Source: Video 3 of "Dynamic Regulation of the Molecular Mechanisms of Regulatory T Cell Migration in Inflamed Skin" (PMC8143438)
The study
The authors use multiphoton intravital microscopy of flank skin in living, anaesthetised Foxp3-GFP mice to examine which molecules affect the movement of regulatory T cells (Tregs) in the dermis, in resting skin and in skin with oxazolone-induced contact sensitivity.

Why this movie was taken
It tests RGD-binding integrins. Two hours before imaging, contact-sensitised and challenged mice were injected in the flank skin with RGD peptide, which blocks integrin binding to fibronectin (right panel, labelled RGD), or control RAD peptide (left panel, labelled RAD). Skin was imaged 24 h and 48 h after challenge; the movie appears to show these as consecutive sequences, probably 24 h first, but the shown frames do not print the time point. Green: Tregs (GFP). Blue: dermal collagen (second harmonic signal). Yellow: hair follicles. Coloured lines: Treg migration paths. Images were acquired every 60 s; each sequence covers about 30 min. No clock is visible in the shown frames. Scale bars 40 µm.

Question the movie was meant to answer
How do Tregs in the dermis behave with RGD peptide compared with control peptide, at each time point?

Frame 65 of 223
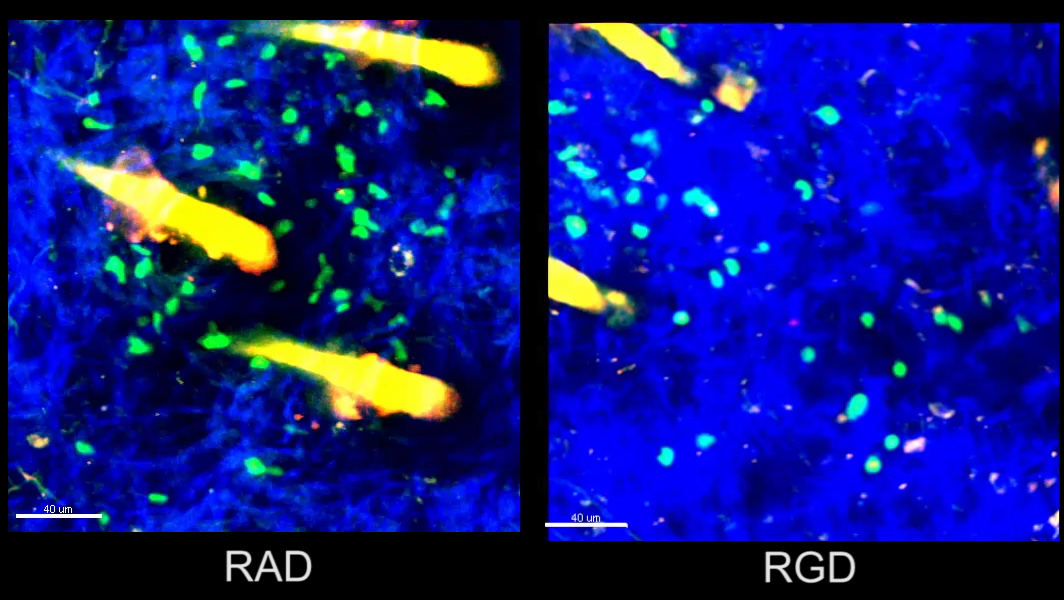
Twenty-four hours after challenge, Foxp3-GFP Tregs have populated the dermis of both inflamed flanks, lying among collagen bundles and beside hair follicles. These T cells restrain the response to oxazolone, and to do so they must move through the matrix to reach antigen-presenting cells and effector T cells. Leukocytes in loose three-dimensional matrix can often crawl without integrins, by actin flow and squeezing. In inflamed ear dermis, however, fibronectin lies along many collagen fibres, and Th1 cells there need the RGD-binding integrins αvβ1 and αvβ3 to move (PMC7393769). RGD peptide competes for those sites and RAD does not, so the comparison asks whether Tregs need that grip to migrate.

With RAD, many Tregs are elongated or irregular, as expected of polarised, crawling cells, and they crowd between follicles where collagen signal is sparse. With RGD, many are compact and round, particularly away from the follicles, though some are still bent or stretched. The rounding would fit lost traction, but one frame shows neither speed nor path, and a round outline can be an elongated cell seen end-on. The fields also differ in follicle content and collagen signal, perhaps from depth or gain, so Treg density cannot be credited to the peptide. No tracks are drawn yet, so motility remains untested.

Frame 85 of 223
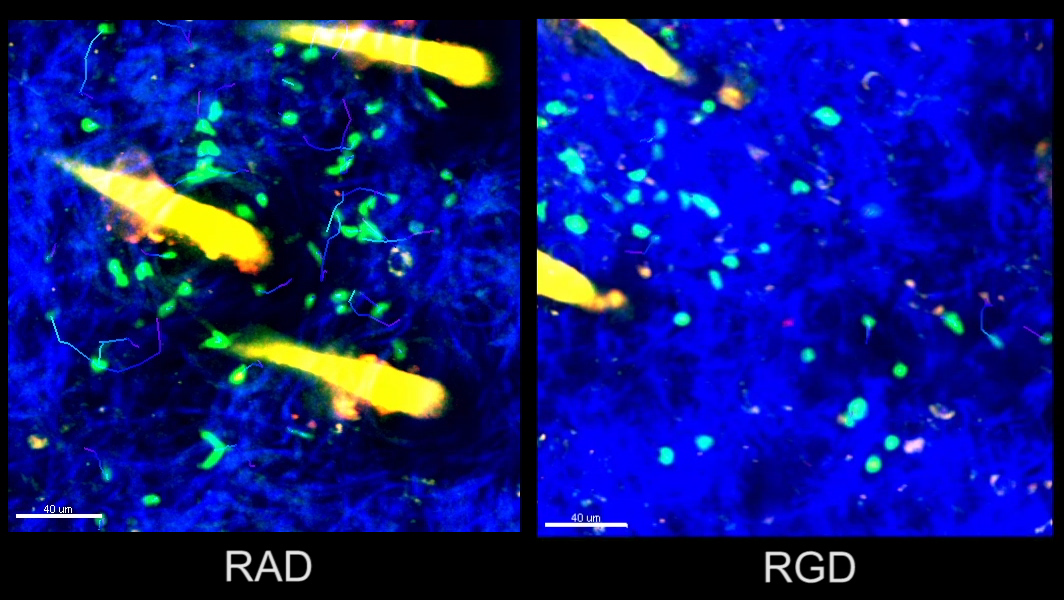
With RAD, many Tregs now show active crawling. They leave bent paths, several 30-40 µm or longer, through the collagen-poor zone between follicles and into the surrounding matrix. The turns suggest local searching rather than pursuit of one shared cue. A Treg below the lowest follicle is forked, probably extending rival protrusions before committing to one. Other control cells beside the follicles hold their ground, so motility is mixed even with integrins free.

With RGD, most Tregs stay put once tissue drift is allowed for, including the compact, round cells noted earlier, which makes lost traction more likely than an end-on view. Only a few short paths appear, mainly near the follicle tip and at the far edge. Between successive images, taken a minute apart, about 16% of control Treg steps exceed 3 µm against about 4% with RGD. Most Tregs here therefore probably need an RGD-dependent grip, perhaps on fibronectin. The few movers could be incompletely blocked or crawling without it. The different matrix of the two fields could contribute, and playback restarts once in both panels near the beginning, so only the later, in-order images count for these steps.

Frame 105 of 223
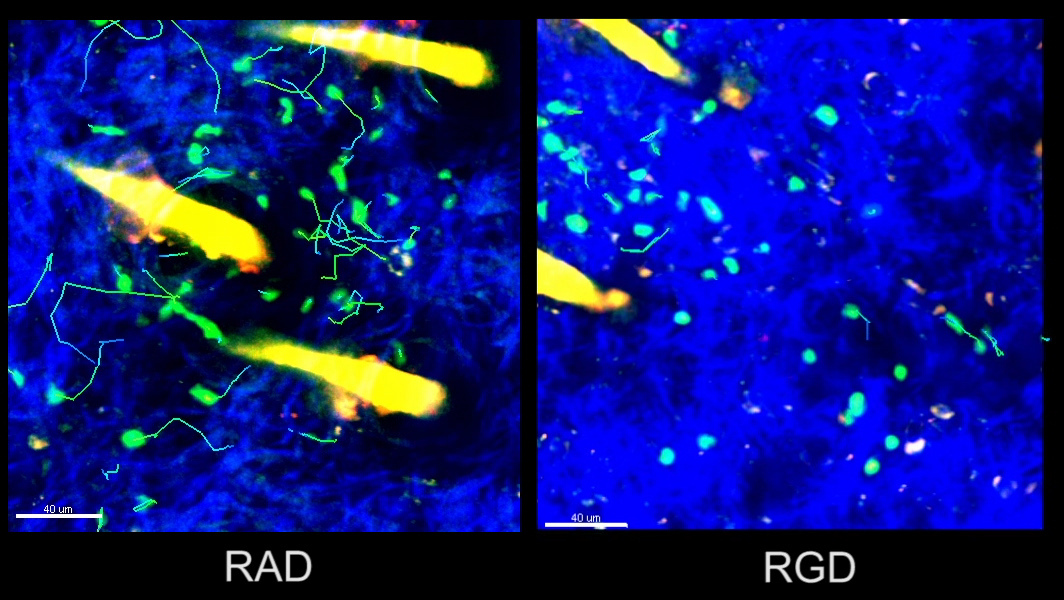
With RAD, Tregs keep patrolling, and their paths now separate into two modes. In the collagen-poor gap between follicles, several cells turn back repeatedly and leave a tangle of short, crossing paths, probably a local search around antigen-presenting cells or other partners, which are unlabelled. Elsewhere, cells relocate: the forked Treg below the lowest follicle travels roughly 40 µm, rounding up and spreading new lobes again and again on the way, so repeated branching seems part of how it steers rather than a single choice. At that follicle's narrow end, a Treg draws out into a body almost 30 µm long that reaches a star-shaped group of Tregs, while another slips into the group from the far side. Contact could still be overlap in depth. A long straight path also enters the group, but no clear cell body lies under part of it, so it may join two different cells.

With RGD, the compact, round Tregs hold both shape and position; about 5% of one-minute steps exceed 3 µm, against about 22% with RAD. At the far side, however, a stretched body proves to be two cells: an ovoid Treg stays while its neighbour slides out along the same line and ends about 15-20 µm away. A few others shift briefly. Some Tregs can therefore still polarise and crawl, which argues against wholesale poisoning; the peptide more likely removes traction, incompletely or only from cells that depend on it.

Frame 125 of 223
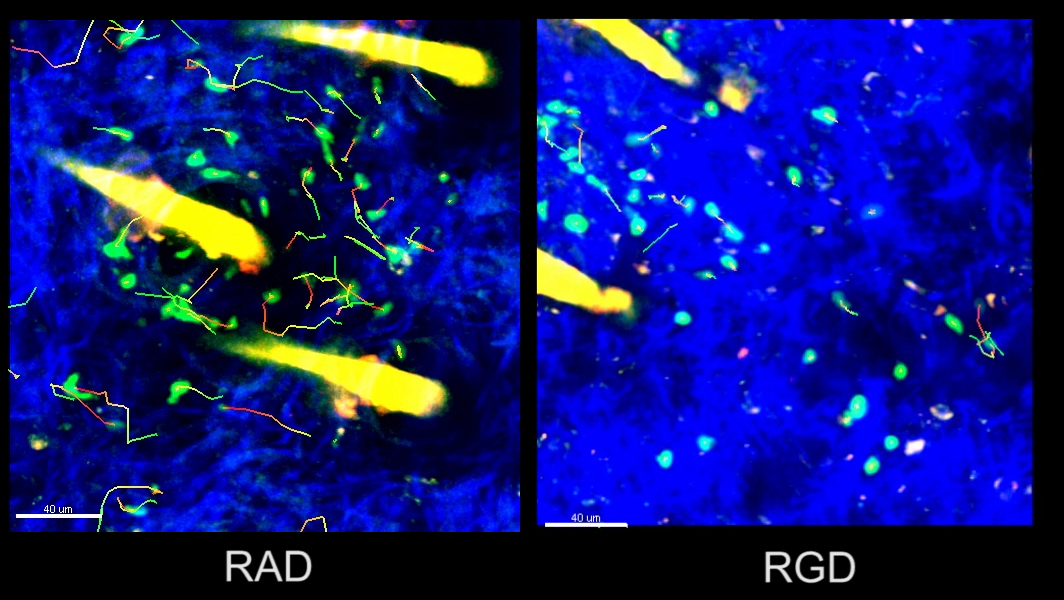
With RAD, Tregs keep exploring by changing shape and direction. The compact Treg below the lowest follicle turned sharply and travelled about 35-40 µm net to ground another Treg had been using; their paths cross there, as in an undirected search. Beside the middle follicle, a Treg comes into view, stretches along the follicle's flank, then broadens and branches about 15 µm on, perhaps guided by the perifollicular matrix. At the lowest follicle's narrow end, the elongated Treg shortens and draws back into a cluster. That persistence makes a shared stopping site, perhaps an unlabelled antigen-presenting cell, more plausible than chance overlap, though depth is unresolved.

With RGD, the round Tregs away from follicles still hold their places. Short paths increase in the group near the follicles, and the far-edge path doubles back over about 20 µm. These Tregs can still make motile attempts but rarely turn them into long relocation, consistent with weakened, incompletely blocked traction.

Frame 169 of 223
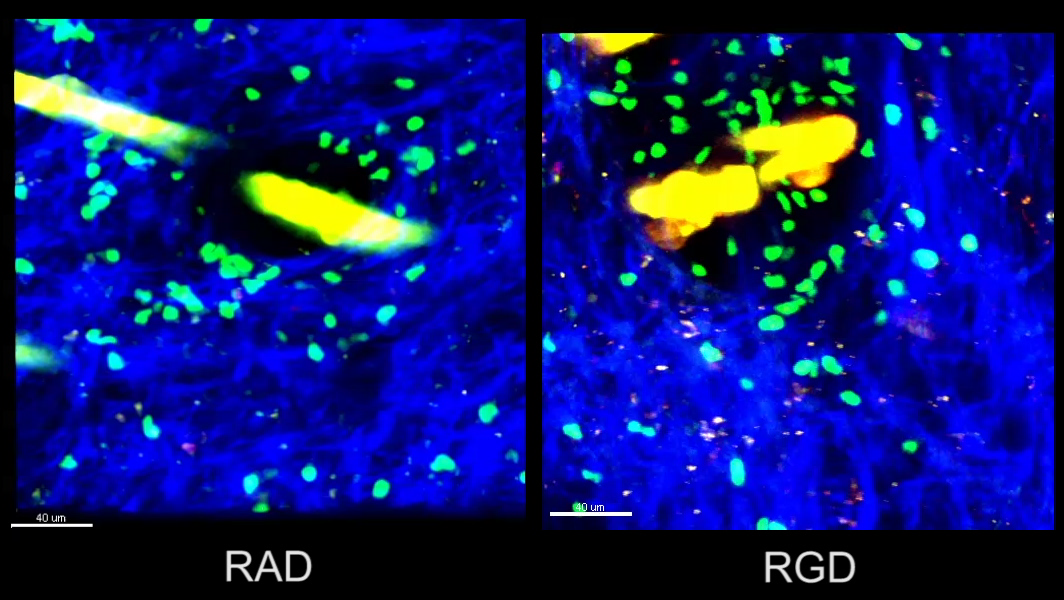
The response is now sampled at 48 h in new fields, so no Treg can be followed from the 24 h sequence. In both fields, Tregs gather in and beside the collagen-poor zone around follicles. Chemokines and antigen-presenting cells probably draw or retain them there, though neither is labelled. With RGD they are about as numerous as with RAD, some lining up in rows near the follicle. Blocking RGD sites for two hours therefore has not emptied this niche, but most cells probably arrived before injection.

Treg shapes are much alike under the two peptides. A little over a third are clearly stretched or bent in each field, including several beside the follicle with RGD, and the rest are compact. Compact, round cells are thus common here with integrins free, so a round outline alone does not report lost traction; it could equally be a pausing cell or an elongated one seen end-on. No tracks are drawn, so integrin dependence at 48 h is untested.

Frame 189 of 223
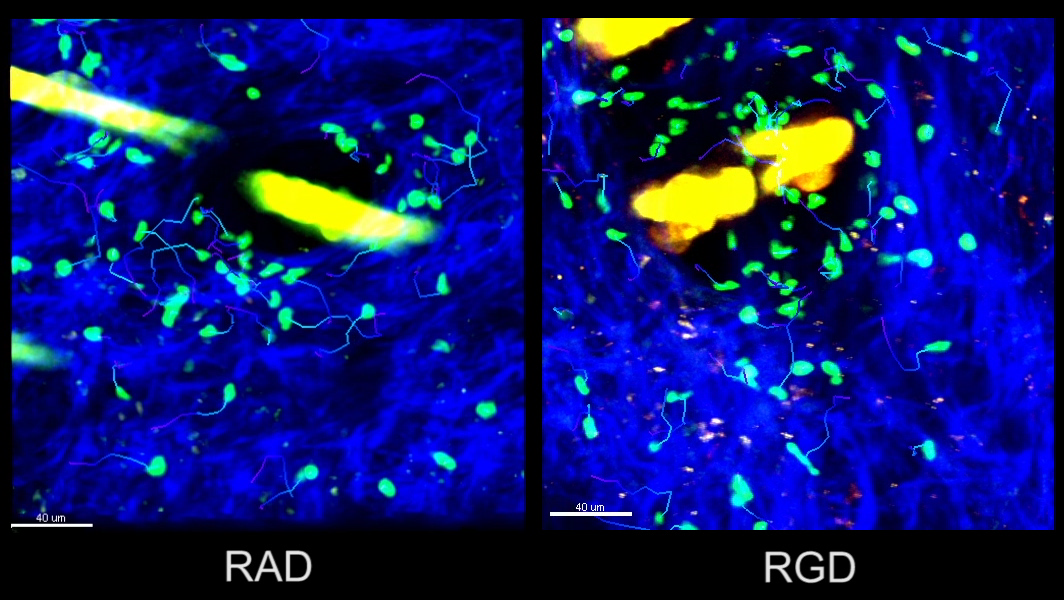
At 48 h, Tregs migrate widely with RGD-binding sites blocked as well as free, so the largely static behaviour seen with RGD at 24 h is not repeated. With RGD, several cells cross collagen-rich dermis on paths of roughly 30-40 µm, including one with a drawn-out body aligned with its path. The row beside the follicle breaks into changing clusters and bent cells, while a few nearby Tregs hold position. Paths lying over the follicle itself may be tracking errors from its bright signal.

Control Tregs leave looping, crossing paths at the edge of the perifollicular zone and longer runs deeper in collagen. The two groups also step alike from minute to minute: about 30% of steps exceed 3 µm with RAD and about 27% with RGD.

Tregs at this stage probably rely less on RGD-dependent grip, perhaps using collagen-binding integrins or low-adhesion squeezing as the matrix and their activation change. Weaker peptide exposure or field differences could also explain the movement, and one field per peptide cannot exclude a modest effect.

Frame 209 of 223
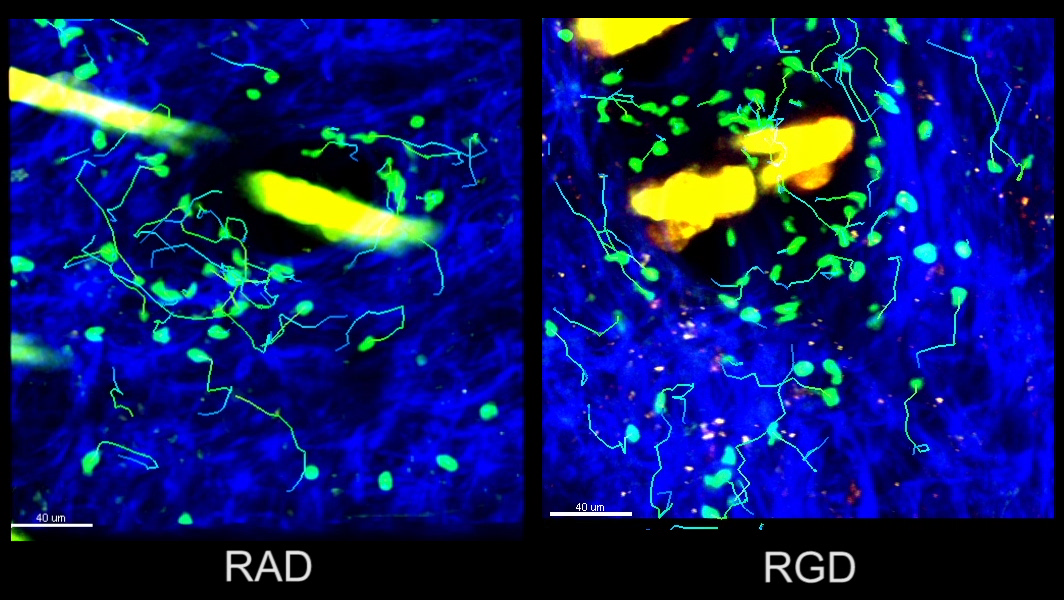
Tregs with RGD sites blocked now sustain their migration rather than making brief attempts, strengthening the view that motility at this stage tolerates the blocker. In the collagen below the follicle, one Treg slides past two compact neighbours that stay put and emerges about 40 µm from where it was. Blocked cells can therefore still push through crowded matrix, probably by squeezing or through non-RGD adhesions. The drawn-out Treg retracts, pauses as a compact body, then moves off sideways by about 20 µm, as if it had repolarised. Two others skirt the follicle on nearly parallel paths of about 50 µm, perhaps guided by the collagen border or a shared cue.

Control Tregs show the same mixture: looping local search beside the follicle, a cell deep in collagen that doubles back about 30 µm, and stationary cells. Longer paths partly reflect accumulated time, but minute-to-minute steps match as well, with a little over a quarter above 3 µm under either peptide. That supports preserved motility, though incomplete blockade remains possible.

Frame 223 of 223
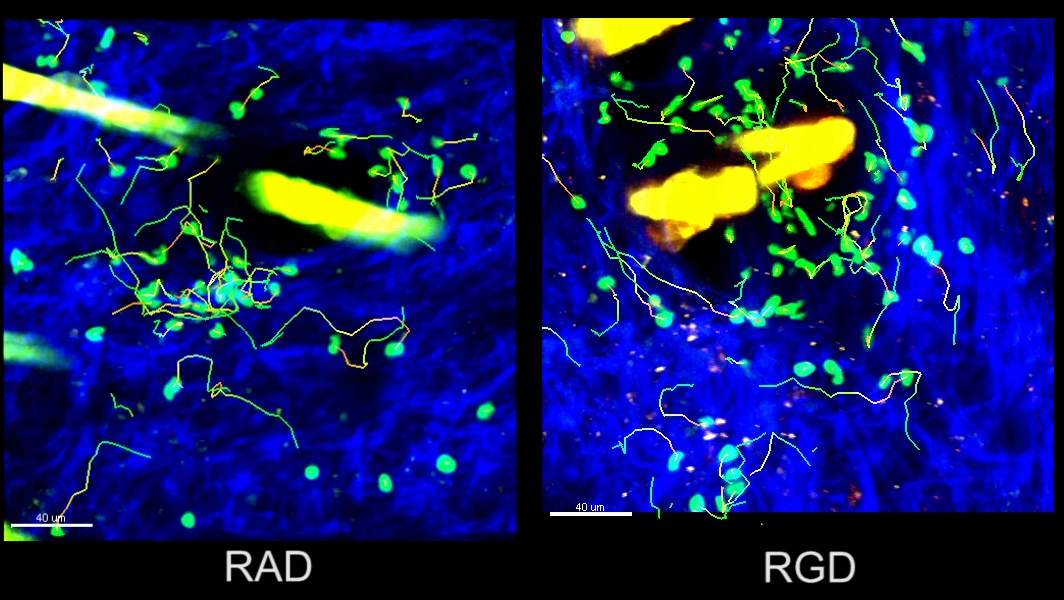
By the end of the 48 h sequence, control Tregs have concentrated their search at the edge of the perifollicular zone. Cells that were loosely spread there now crowd into a dense patch of looping, crossing paths, while a few routes lead outward. The site is not new: Tregs were clustered within about 10 µm of it when the 48 h sequence opened, then loosened before gathering again. This coming and going fits transient interactions around an unlabelled antigen-presenting cell or a local chemokine source, though overlap in depth and the drawn paths could exaggerate the crowding. Deeper in collagen, another control Treg crawls about 35 µm while several others stay put.

With RGD sites blocked, the Treg that slid past two stationary neighbours continues roughly 25-30 µm through collagen and ends beside another Treg. Others circle locally beside the follicle, so both relocation and local search persist. The contrast with 24 h therefore holds: RGD-dependent grip seems to limit Treg migration then but is less necessary at 48 h. Alternative adhesion or squeezing could compensate, but weaker blockade remains possible.

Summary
Foxp3-GFP Tregs restrain contact hypersensitivity in the dermis, where they must travel through collagen to meet partner cells. They can move by gripping matrix through integrins or by low-adhesion squeezing, and this movie tests the RGD-dependent grip.

In the roughly 30 min sequence 24 h after challenge (frames 65-125), many control Tregs crawled. Some searched locally between follicles with repeated turns, while others relocated 35-40 µm or more. With RGD, most held position. A few slid or doubled back over about 15-20 µm, so the machinery for polarising was not abolished.

In the 48 h sequence (frames 169-223, new fields), Tregs gathered around follicles under both peptides. By frame 189 both groups were migrating, and by frame 223 both combined local looping, longer runs and stationary cells. Dependence on RGD-binding integrins therefore appears to fall as inflammation evolves, probably as adhesion or the matrix changes.

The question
The movie answers it for one field per condition. At 24 h, about 23% of minute-to-minute Treg steps exceed 3 µm with RAD but only about 5% with RGD (median step 1.1 against 0.6 µm, the latter close to measurement jitter). At 48 h, about 30% exceed 3 µm with either peptide. This supports a need for RGD-binding integrins at 24 h but not at 48 h. In the same study's αv-antibody movie the pattern is similar: fewer large steps than isotype at 24 h (about 11% against 33%), with no such loss at 48 h, which points toward αv integrins. In inflamed ear dermis, Th1 cells also depend on αvβ1 and αvβ3 (PMC7393769). Follicle content and collagen signal differ between fields, peptide exposure is unknown, and a modest 48 h effect could be missed. RGD also blocks integrins that bind ligands other than fibronectin.

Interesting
Control Tregs cluster beside the perifollicular zone when the 48 h sequence opens, loosen, then crowd into a looping patch at nearly the same site (frames 169-223). A persistent hub could mark antigen-presenting cells or a chemokine source; T cells do cluster with dendritic cells and macrophages in skin (PMC8515907). The return is fairly clear, its cause is not, and drawn paths exaggerate the final density. Image CD11c-reporter mice and block candidate chemokine receptors.

With RGD, Tregs follow nearly parallel paths skirting the follicle (frames 195-223). Collagen borders may guide them without RGD-dependent grip, though a shared cue is possible; confidence is low to moderate. Compare path angles with fibre angles, then inhibit α1β1/α2β1 collagen-binding integrins or ROCK-driven squeezing.

Moving and stationary Tregs lie side by side under both peptides, and compact cells at 48 h include movers, so shape predicts motility poorly. Stationary cells may be held by partners or antigen, or may be a distinct subset. The mixture is clear, its meaning uncertain. Track individuals longer with a calcium or Nur77 reporter, and block MHC class II.

